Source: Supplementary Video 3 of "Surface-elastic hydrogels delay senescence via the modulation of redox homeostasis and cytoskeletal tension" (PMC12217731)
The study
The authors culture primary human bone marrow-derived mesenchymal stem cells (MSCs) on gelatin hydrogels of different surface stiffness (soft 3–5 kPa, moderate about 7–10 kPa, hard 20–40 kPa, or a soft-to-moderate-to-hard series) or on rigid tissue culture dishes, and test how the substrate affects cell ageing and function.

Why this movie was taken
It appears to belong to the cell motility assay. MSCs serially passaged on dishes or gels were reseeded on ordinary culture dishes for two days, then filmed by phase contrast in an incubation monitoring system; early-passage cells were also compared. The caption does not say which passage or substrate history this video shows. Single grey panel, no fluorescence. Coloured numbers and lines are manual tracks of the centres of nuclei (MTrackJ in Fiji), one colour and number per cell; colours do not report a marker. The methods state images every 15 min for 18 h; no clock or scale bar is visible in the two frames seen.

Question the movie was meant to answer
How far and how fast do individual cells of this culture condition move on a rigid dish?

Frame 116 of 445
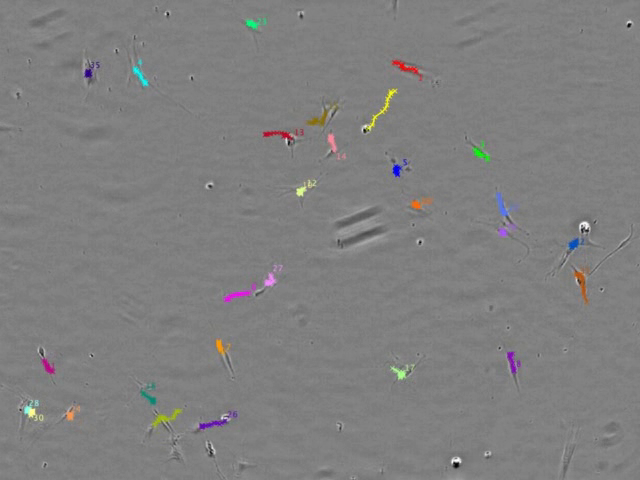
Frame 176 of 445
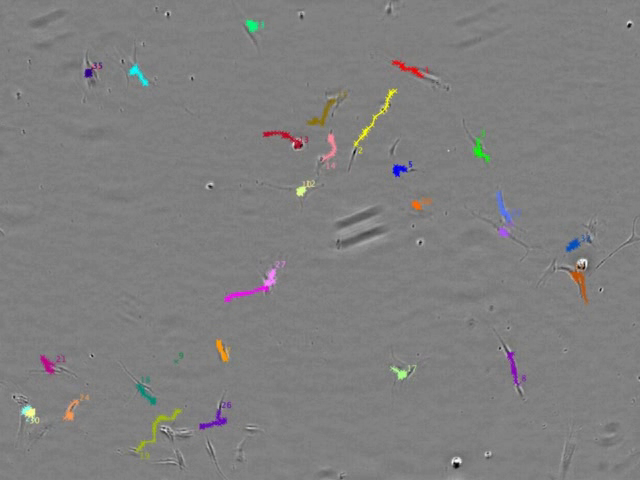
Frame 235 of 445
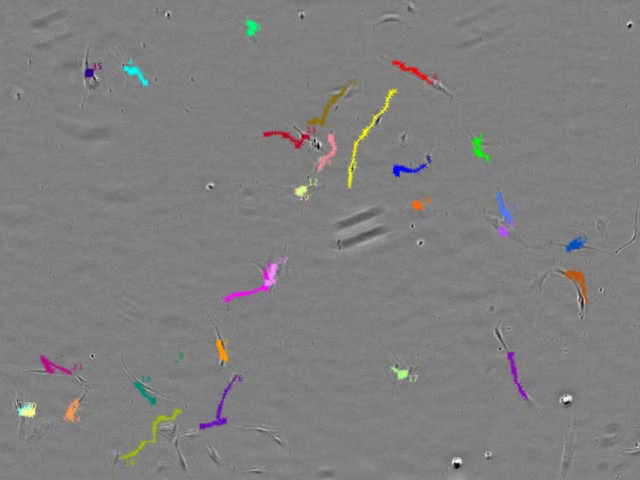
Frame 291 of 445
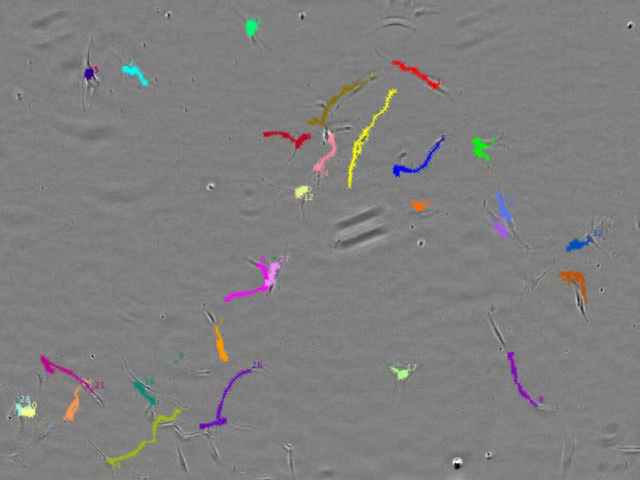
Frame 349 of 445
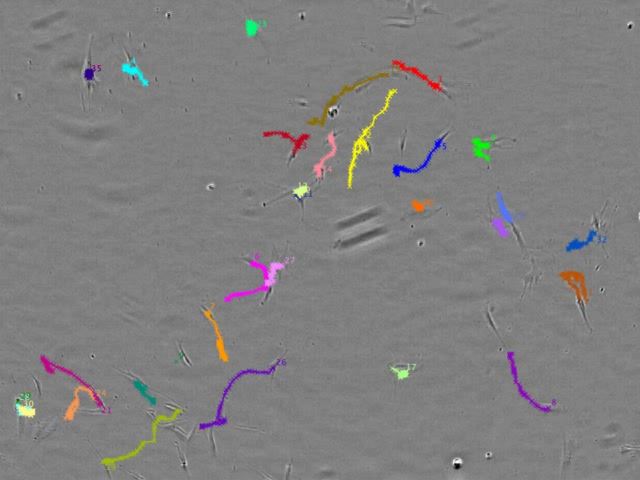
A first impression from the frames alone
One daughter spreads while her sister stays compact for about ten hours, yet still changes place. Seen: cell 13 is already compact and bright early on, and is fully round for at least about an hour before dividing near frames 191-203. The tracked daughter becomes a spindle. The sister stays phase-bright, moves past cell 14's path to the start of track 15, rounds, lengthens briefly and becomes compact again. Inference: adhesion capacity or damage may have been shared unequally, or a slow mitosis may have produced one faulty daughter. Displacement with little spreading suggests low-adhesion movement or being carried by neighbours. Early apoptosis without final lysis is also possible.

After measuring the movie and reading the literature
One daughter cell stays compact, its sister spreads
In one of fourteen stem-cell divisions checked, one apparent daughter stretched out while the other stayed compact and bright for most of ten hours yet changed place; the mother was already compact, and the film cannot show why.

Limits first: one event, a mitotic figure hidden by the track label, and no nuclear, adhesion or viability marker. Cause cannot be tested on this film.

The movie follows human bone marrow stromal cells crawling on a dish. It holds about 74 acquisitions, each shown for six video frames, so about 18 h at 15 min. Cell 13 rounds at acquisitions 25-30 and appears as two bodies by 31-34. One becomes a thin spindle. The other, untracked, can be followed to the last frame, about 10 h, and moves 37 px from beside track 13 to the start of track 15. It extends a process, stays round for about 2.5 h, grows a tail, then becomes compact again. Fixed debris drifts 1.5 px or less. The first reader's description therefore holds, except that brightness was not unbroken: it fell at acquisitions 60-70, partly under a label.

It is unusual among what was counted. A compact bright body stayed near the site in 9 of 11 time points for cell 13, and in no sustained way in 13 other divisions, six here and seven in four other movies. Brief hits in four controls came from other round or dividing cells. A simpler contrast measure overlapped at its edges.

The proposed causes are not established. The mother was already compact for six hours and moved about 40 px in that state, so damage at division is not required. I favour a pre-existing state that stayed with one product, at about even odds. Two measurements count against it. The mother's contrast was lower and more variable than the product's. The product, when round, is no smaller than undivided mitotic cells, which fits poorly with half a cell and leaves room for two cells in contact from the start.

Supplementary Video 5 supplies another rival: a faceted refractile particle is moved about by cell 25 and then abandoned, without division. The main object shows no facets and looks cellular, but a cell holding one particle would also leave exactly one bright product.

The source paper reports pooled migration distance and speed and population cell area, and its tracks omit this cell. PMC6447157 already documents twin differences in stromal cells; what is left is this one case of one-sided failure to spread. A nuclear label, a viability dye and particle imaging in bright cells before and after division would decide it.

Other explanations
1. Refractile particle carried by cells, without unequal division (about 25%). For: movie 5's faceted particle is moved with cell 25, left behind, then shifts beside other cells; the main object's fastest steps (a48-50, about 7 px) coincide with contact by a spindle cell. Against: no facets; smooth rounding and processes, though a thin cell beneath a particle could supply the processes.
2. Two cells in contact from the start that separate (about 15%). For: two dark strokes at a0-12; the compact product's footprint (58-110 px when rounded) is not smaller than undivided mitotic cells (62-89 px), which is unexpected for half a cell. Against: a single rounded body at a25-29.
3. Slow or faulty mitosis damaged one daughter (about 15%, overlaps). For: rounding about twice as long as controls; product brighter than the mother. Against: the mother was compact beforehand; rounding onset unclear.
4. Early apoptosis (about 10%, may coexist). For: brightness, rounding at a49-59. Against: processes afterwards, no lysis by the end; the film stops too early to exclude it.
5. Passive transport: possible at a48-50; 5-7 px of movement at a38-45 had no neighbour visibly in contact.
6. Drift or stage movement: rejected.

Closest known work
Nearest, opened in passages: PMC6447157, lineage tracking of human bone marrow stromal cells every 15 min, with spread area per cell and twins differing in lifetime and senescence. Same: cell type, sampling, twin differences. Left as new: one product staying compact and bright for hours beside a spread sister, from an already compact mother; a single case. PMC10104879 (opened in passages): daughters normally re-form adhesions and spread; no sister asymmetry in the passages read. Abstracts only: PMC4931277 (shape memory despite mitotic rounding), PMC5833898 (sister asymmetry in pluripotent cells), PMC12706016 (unequal mitochondria and sister fate).

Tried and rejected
Rounded-size comparison: mitotic controls mostly 62-89 px, compact product 58-110 px; it does not support a half-volume daughter, but mother 13 is overlay-masked so the test is weak. Radial halo fit locked onto small radii and was discarded. Simple 20 px contrast windows mixed in neighbours and ranges overlapped, so the blob test was added. Tracked-daughter contrast is masked by its overlay. Movie 5's compact object looked like a repeat but is a faceted particle. Movie 2 candidates were mostly debris. Literature searches: checks.

